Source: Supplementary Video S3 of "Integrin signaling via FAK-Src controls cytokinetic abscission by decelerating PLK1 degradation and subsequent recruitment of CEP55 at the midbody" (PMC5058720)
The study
The authors collect mitotic BJ cells (non-transformed, hTERT-immortalized human fibroblasts) by shake-off, put them back on fibronectin or keep them in suspension, and follow cytokinesis to ask how attachment to extracellular matrix and the signals from it affect the process.

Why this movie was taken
It tests one candidate signalling protein, focal adhesion kinase (FAK). Mitotic BJ cells on a fibronectin-coated plate are treated with the FAK inhibitor PF-562271 ("PF"; 5 µM is the concentration listed in the methods). Single panel, phase contrast, 40x objective, no fluorescent marker. The methods give one image every 2 min for 5 h; the printed clock runs from "10" (probably seconds) to 5:01:00. Scale bar 20 µm. The red arrow was added by the authors to point out the region between two daughter cells; it is in the same place in the first and last frames. Other cells and debris are also in view.

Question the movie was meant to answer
How does cytokinesis proceed in attached fibroblasts when FAK is inhibited, and do the daughter cells separate during the filming?

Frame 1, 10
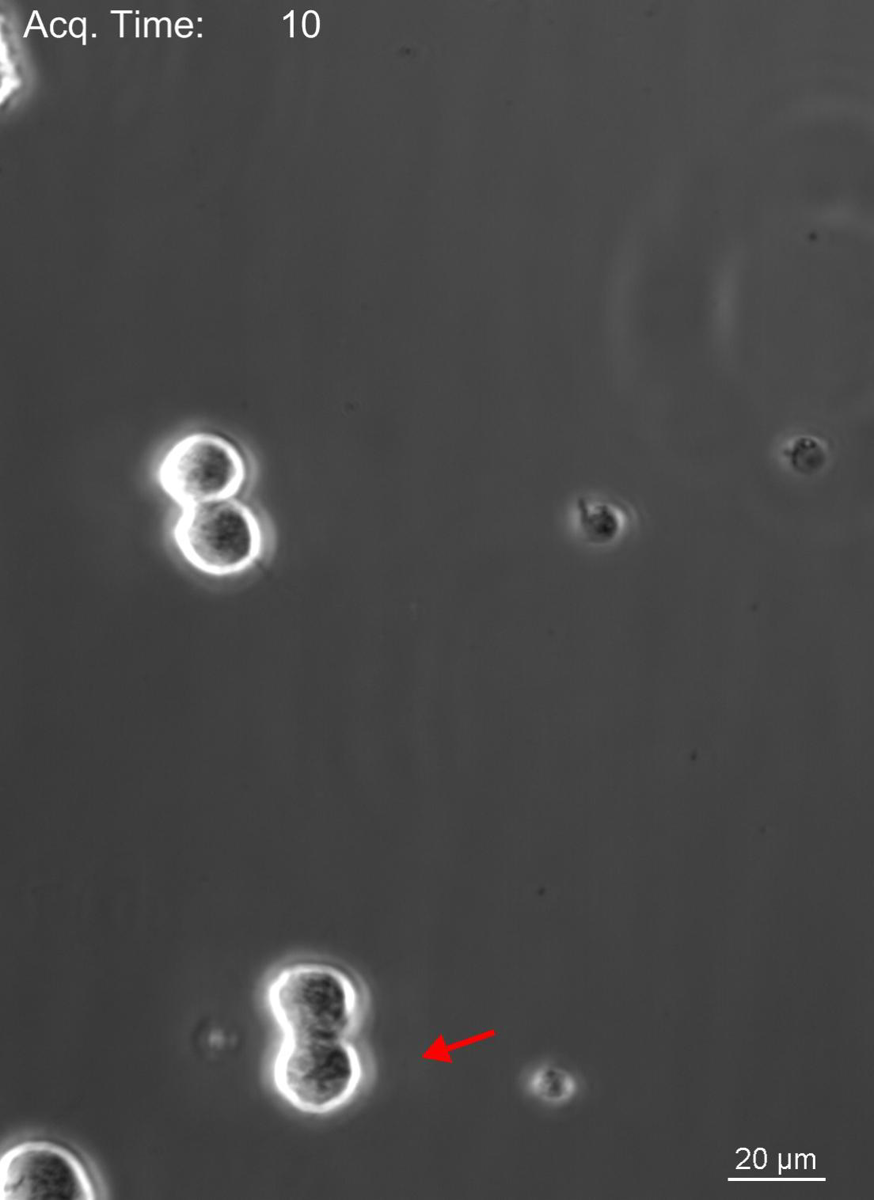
These human fibroblasts are in the middle of cytokinesis, just as they regain the chance to grip fibronectin. In animal cells generally, an actomyosin ring under the membrane constricts the cell equator after anaphase, leaving the daughters joined by a thin microtubule bridge centred on the midbody; ESCRT-III later cuts this bridge in abscission. Meanwhile, integrins normally bind matrix and the daughters flatten. FAK, a kinase recruited to integrin adhesions, signals from these sites and promotes adhesion turnover and migration. With PF-562271 blocking its activity, the experiment asks whether attached cells need that signal to complete the final cut, although spreading and traction, which help pull daughters apart, could be affected too.

Two pairs have already furrowed. In the arrowed pair the waist is still broad and the dark cytoplasm looks continuous across it, so ingression is probably incomplete. The other pair has a deeper cleft with a bright boundary between its daughters, suggesting a later stage, though phase contrast cannot show whether a narrow bridge persists. All four daughters are rounded, with thick bright halos and no lamellipodia, as expected of tall, barely attached cells soon after replating. Neither FAK activity nor integrin engagement is visible here.

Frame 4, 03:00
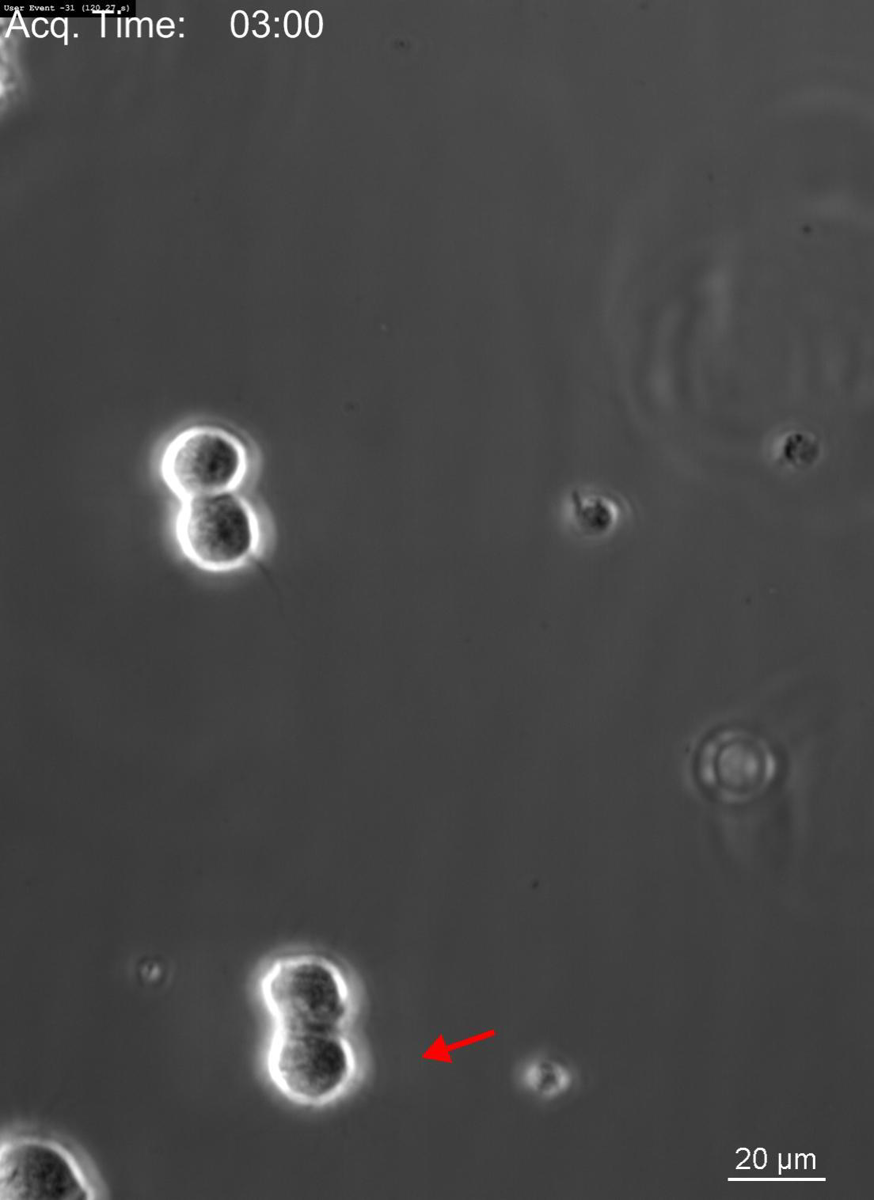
Both pairs hold their shape over these three minutes: no daughters separate and none begin to spread. In the arrowed pair the waist does not narrow measurably and dark cytoplasm still seems to cross it. In cultured mammalian cells, a furrow usually closes within several minutes to about ten, so an actively contracting ring might have shown some narrowing by now. This weakens my earlier reading that ingression is incomplete: the ring may instead have already closed, with the daughters pressed together over a hidden bridge. A slow or paused furrow also remains possible, and three minutes is too short to blame FAK inhibition.

The other pair keeps its deep cleft. A faint thin fibre runs outward from its lower daughter, possibly a retraction fibre or a fine contact with the substrate. The daughters' thick halos persist, so they remain tall and have little visible traction to pull themselves apart.

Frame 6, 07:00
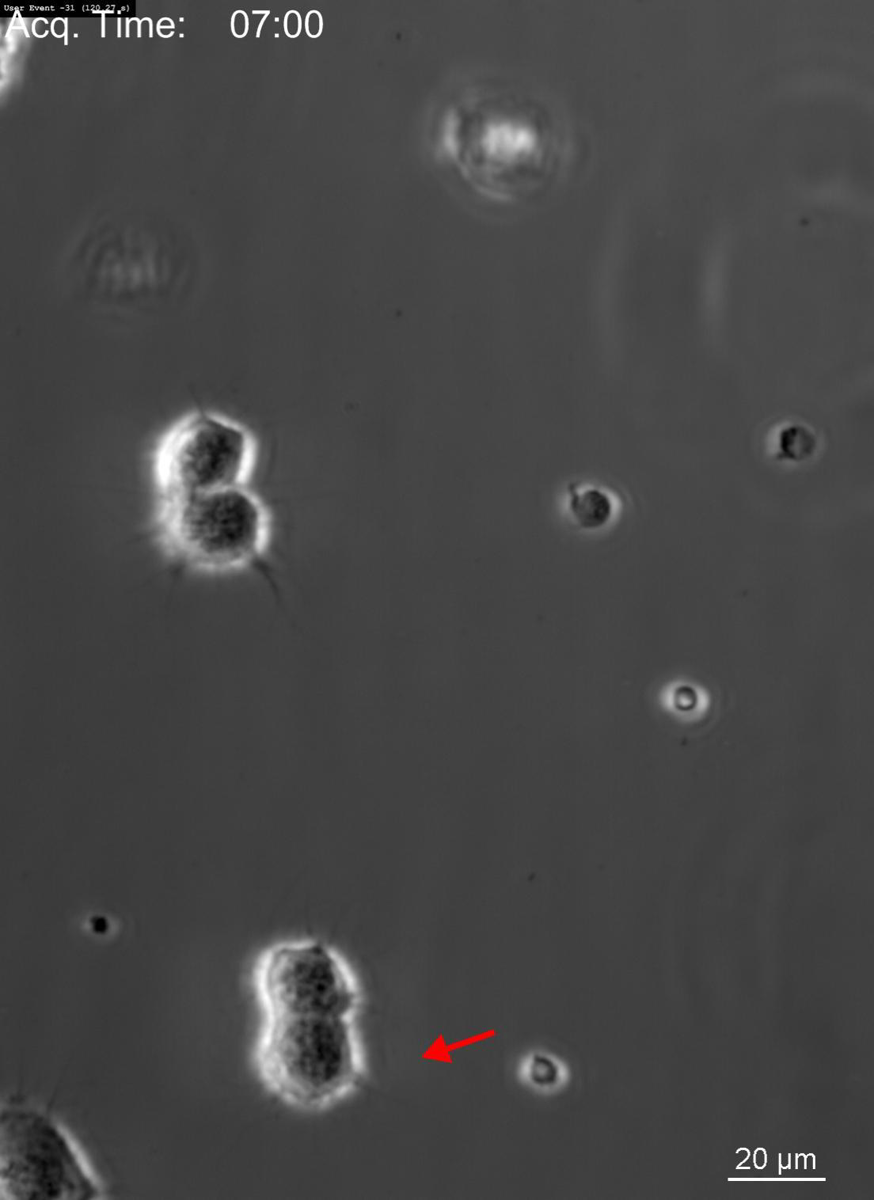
The daughters are starting to take hold of the substrate, even with the FAK inhibitor present. In the unarrowed pair, fine projections now radiate from both cells, the lower daughter's fibre is thicker and joined by others, and the upper daughter's smooth outline has become angular, as if pulled at discrete points. The arrowed pair's margins roughen and put out short protrusions. The halos become ragged, probably because the cells are flattening; a small focus shift could contribute but would not create angular edges.

Actin polymerization probably drives these filopodia-like probes, with integrins binding fibronectin at their tips, though neither is labelled. In other cells, initial attachment and spreading can proceed without FAK. The growing fibre now looks more like a new protrusion than the retraction fibre I suggested.

Division itself shows no clear advance: both pairs stay joined, and the arrowed waist remains broad. Adhesion is therefore beginning before the daughters visibly separate, with no clear sign yet of them pulling apart.

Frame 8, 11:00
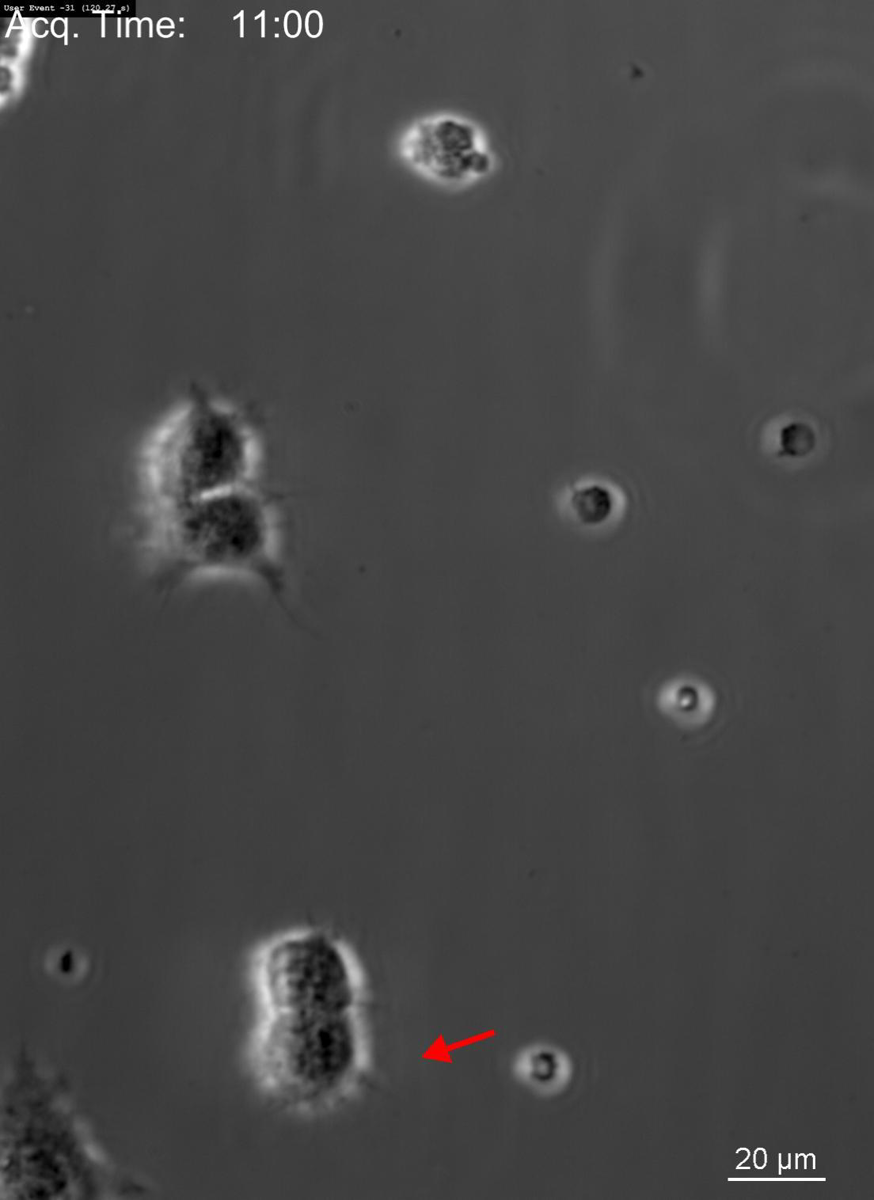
The FAK-inhibited daughters are moving from probing the substrate to spreading on it and pulling. In the unarrowed pair, the upper daughter extends a pointed process from its outer pole. The lower daughter's two corner processes thicken, and the margin between them bows inward, as expected when contractile cortical actin is stretched between two anchored points. Myosin tension on integrin adhesions is the likely cause, so adhesions probably form and bear load despite the inhibitor, though neither adhesions nor remaining FAK activity is visible.

These processes lie mainly at the poles, where traction could draw the sisters apart. The boundary between them sharpens into a bright line, but their bodies barely move apart, so this may reflect flattening as much as separation.

The arrowed pair lags: a fine fringe grows, mainly around the lower daughter, while the waist stays broad and the daughters stay joined. The neighbouring cell at the edge of the field also spreads into a spiky margin, so early spreading is not confined to one pair.

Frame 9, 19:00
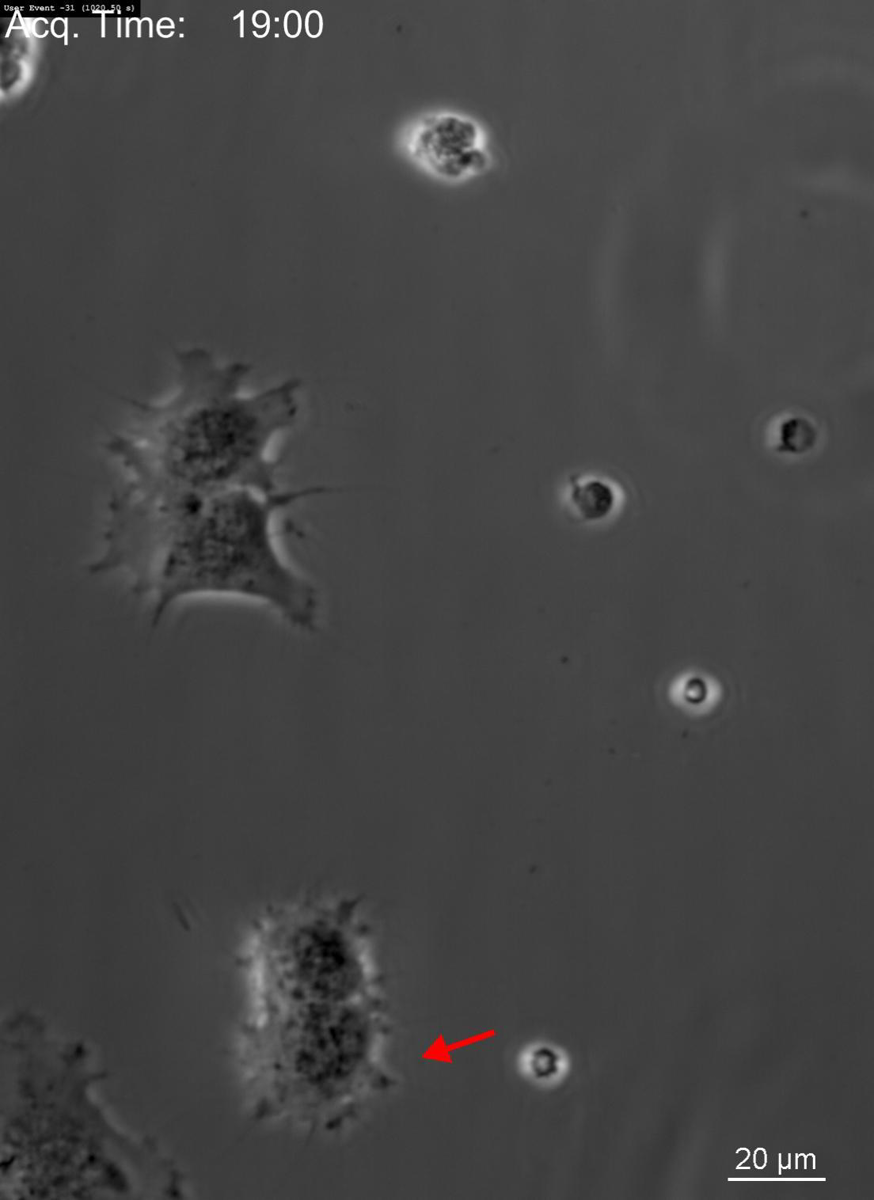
The FAK-inhibited daughters now spread rapidly, changing from tall, rounded cells into thin sheets within eight minutes. In the unarrowed pair, the halos largely collapse and broad lamellae reach outward between pointed anchors. The lower daughter's free edges bow inward between these points, consistent with actin-driven protrusion followed by myosin tension on integrin adhesions. So early spreading does not visibly stall under the inhibitor, although the movie cannot show how completely FAK is blocked.

The arrowed pair follows later, extending a ragged skirt that fills in the notch at its waist. A faint lighter seam between its dark cell bodies favours a closed furrow, but does not prove it.

The unarrowed sisters' bodies sit about 5 µm farther apart, while the arrowed sisters' hardly move (2 µm at most), and sisters stay in contact in both pairs. Protrusions now also surround the flanks, so my earlier emphasis on traction from the poles was too narrow: the cells are spreading in many directions, not clearly crawling apart. Any intercellular bridge remains hidden, and abscission cannot be judged.

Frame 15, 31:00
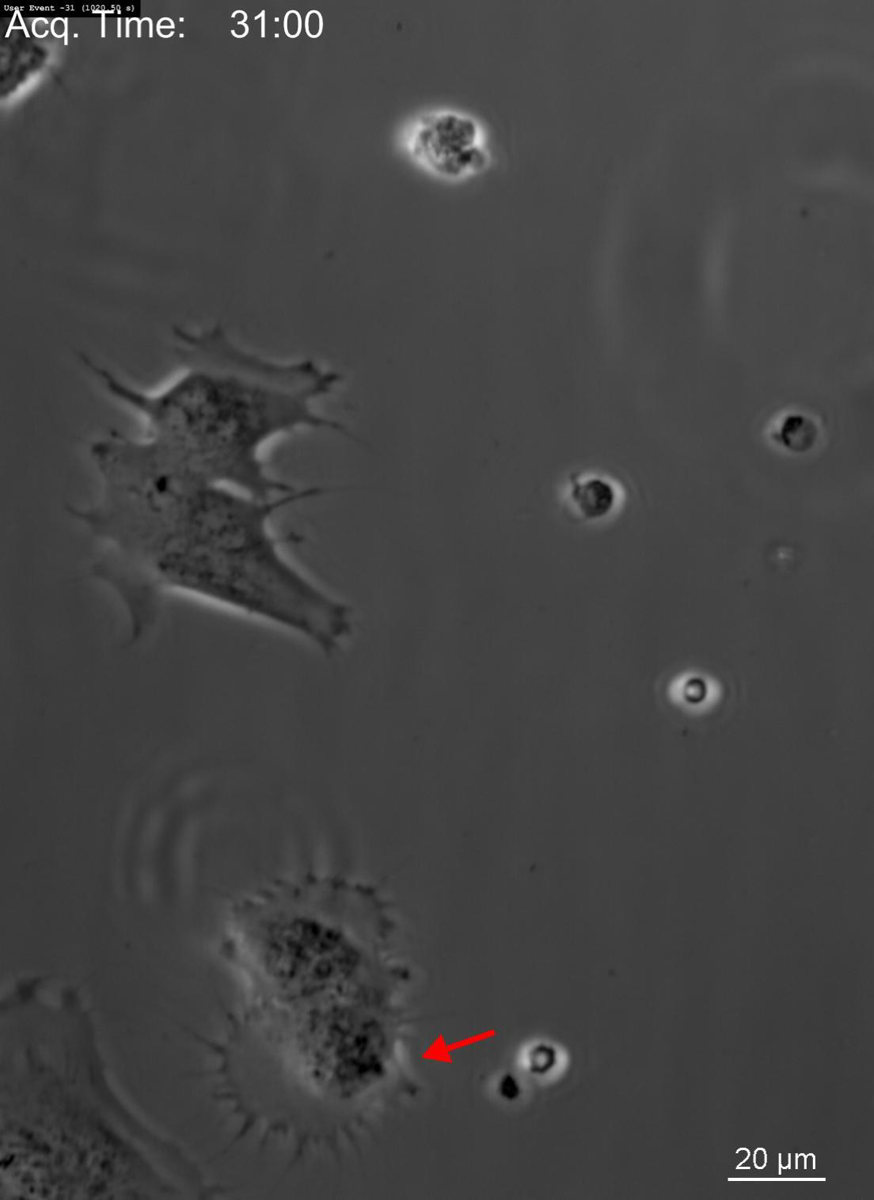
The FAK-inhibited daughters go beyond simple flattening, and the unarrowed pair begins to polarize. Its upper daughter draws out a long pointed process on one side and a broad, spiked lamella on the other, while the lower daughter steadily elongates away from its sister. Its taut, concave edges between anchored tips suggest actomyosin tension on load-bearing adhesions. The two cell bodies move several micrometres farther apart and a bright cleft widens between them on one flank. This updates my last note: the sisters now diverge modestly. Thin cytoplasm still joins or overlaps on the other flank. A dark body persists there, but its changing position and outline fit a vesicle or debris at least as well as a midbody.

The arrowed pair instead spreads radially, with a wider lamella fringed by spikes, probably actin bundles. Its axis tilts, but the bodies hardly separate and the seam stays indistinct. Spreading alone is therefore not parting these sisters, though 31 minutes is too early to call abscission blocked.

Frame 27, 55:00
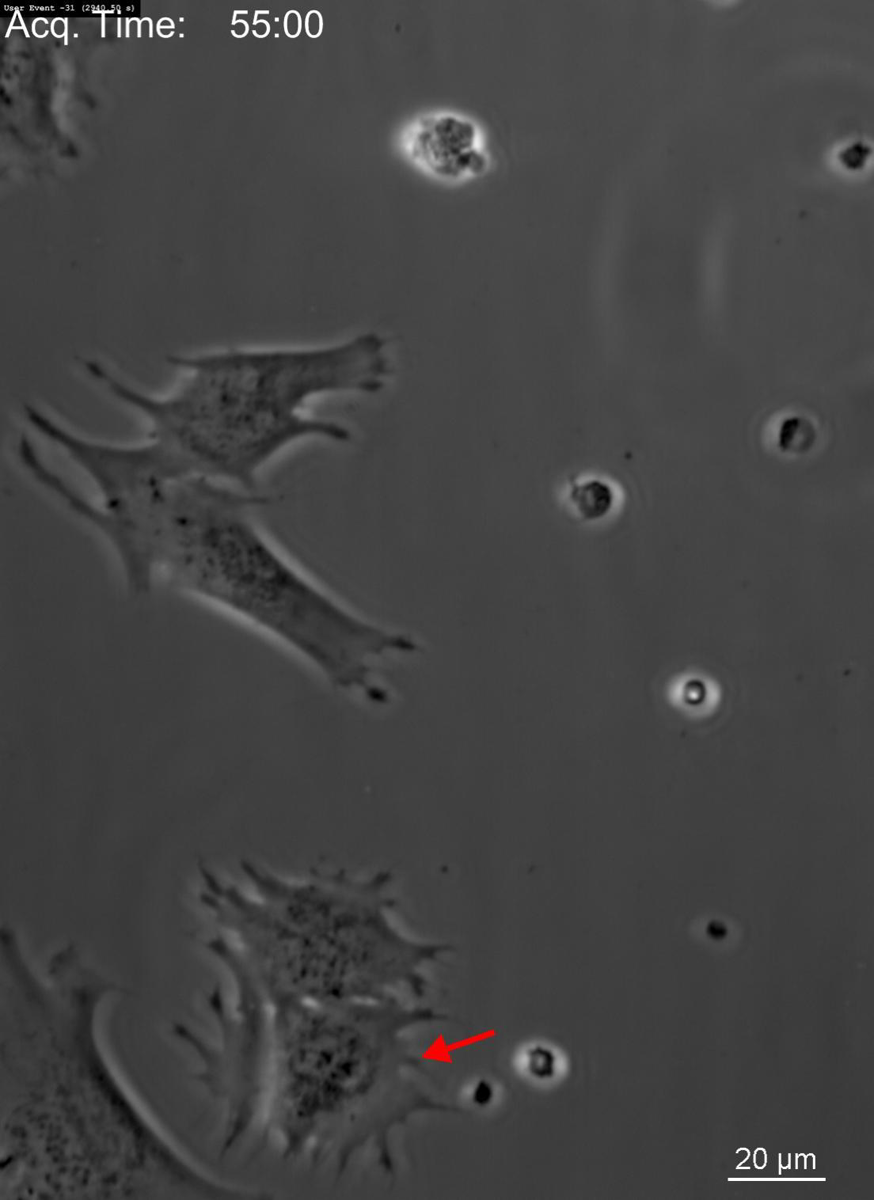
The FAK-inhibited daughters are turning early spreading into organised tension. In the unarrowed pair, the lower daughter lengthens into a spindle while two long processes grow out beside the junction. The upper daughter gathers its spiked lamella into a broad arm, and the bodies diverge by roughly 8 µm. Smooth concave edges strung between dark tips suggest actomyosin pulling on persistent adhesions; FAK loss slows adhesion turnover in other fibroblasts, but no control here shows that effect.

Cytoplasm still joins or overlaps near the outgrowing processes, and the bright slit I called a widening cleft has closed. The dark body there has given way to several scattered granules, making a midbody less likely.

In the arrowed pair, a sharp boundary emerges from about 43 minutes as the bodies move several micrometres apart, strongly favouring a closed furrow. From about 33 minutes a compact dark body, roughly 1.5 µm across, sits between these sisters, and it stays on the boundary as the boundary sharpens, interrupting its bright line. Its size and place suit a midbody, although a vesicle could look the same. A second edge along the lower daughter's flank is probably its sister's lamella overlapping it, or a fold. Neither pair has visibly separated.

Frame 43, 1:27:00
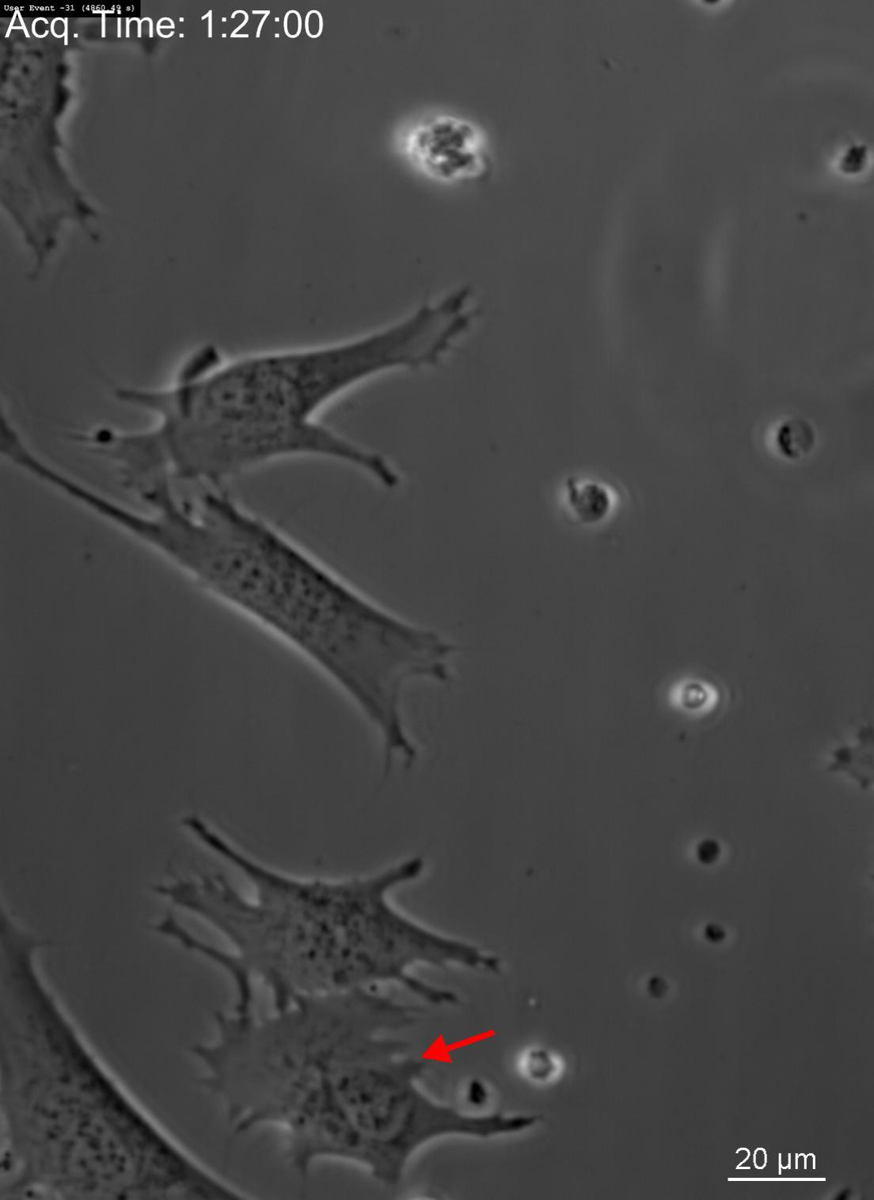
The FAK-inhibited daughters are now migrating like polarized fibroblasts, and their shared contact is shrinking. In the unarrowed pair, the lower sister fans out a front lamella early on and keeps stretching a long tail behind it, while the upper sister extends two arms away from the junction. The two long processes beside the junction prove to be one from each sister: in the last few minutes the upper one collapses back, leaving fine fibres and a dark bead (a remnant or debris). Myosin tension probably tore or released its adhesions, so detachment can still occur despite the inhibitor, which weakens my hint of persistent adhesions. Their contact is reduced to short, ragged strands.

In the arrowed pair, the extra flank edge disappears, bright gaps open along the boundary, and the bodies part by roughly another 5 µm as both sisters grow long, tapered processes. The dark body stays with the boundary but shifts about 8 µm along it, dims briefly near 1:25, and then lies in one of the gaps, close against the upper sister's inner margin. A midbody held by a bridge could be carried sideways like this as the margins pull unevenly. A central stretch still touches, and overlapping lamellae, retraction fibres or an uncut bridge could all hold either pair together, so abscission remains unproven.

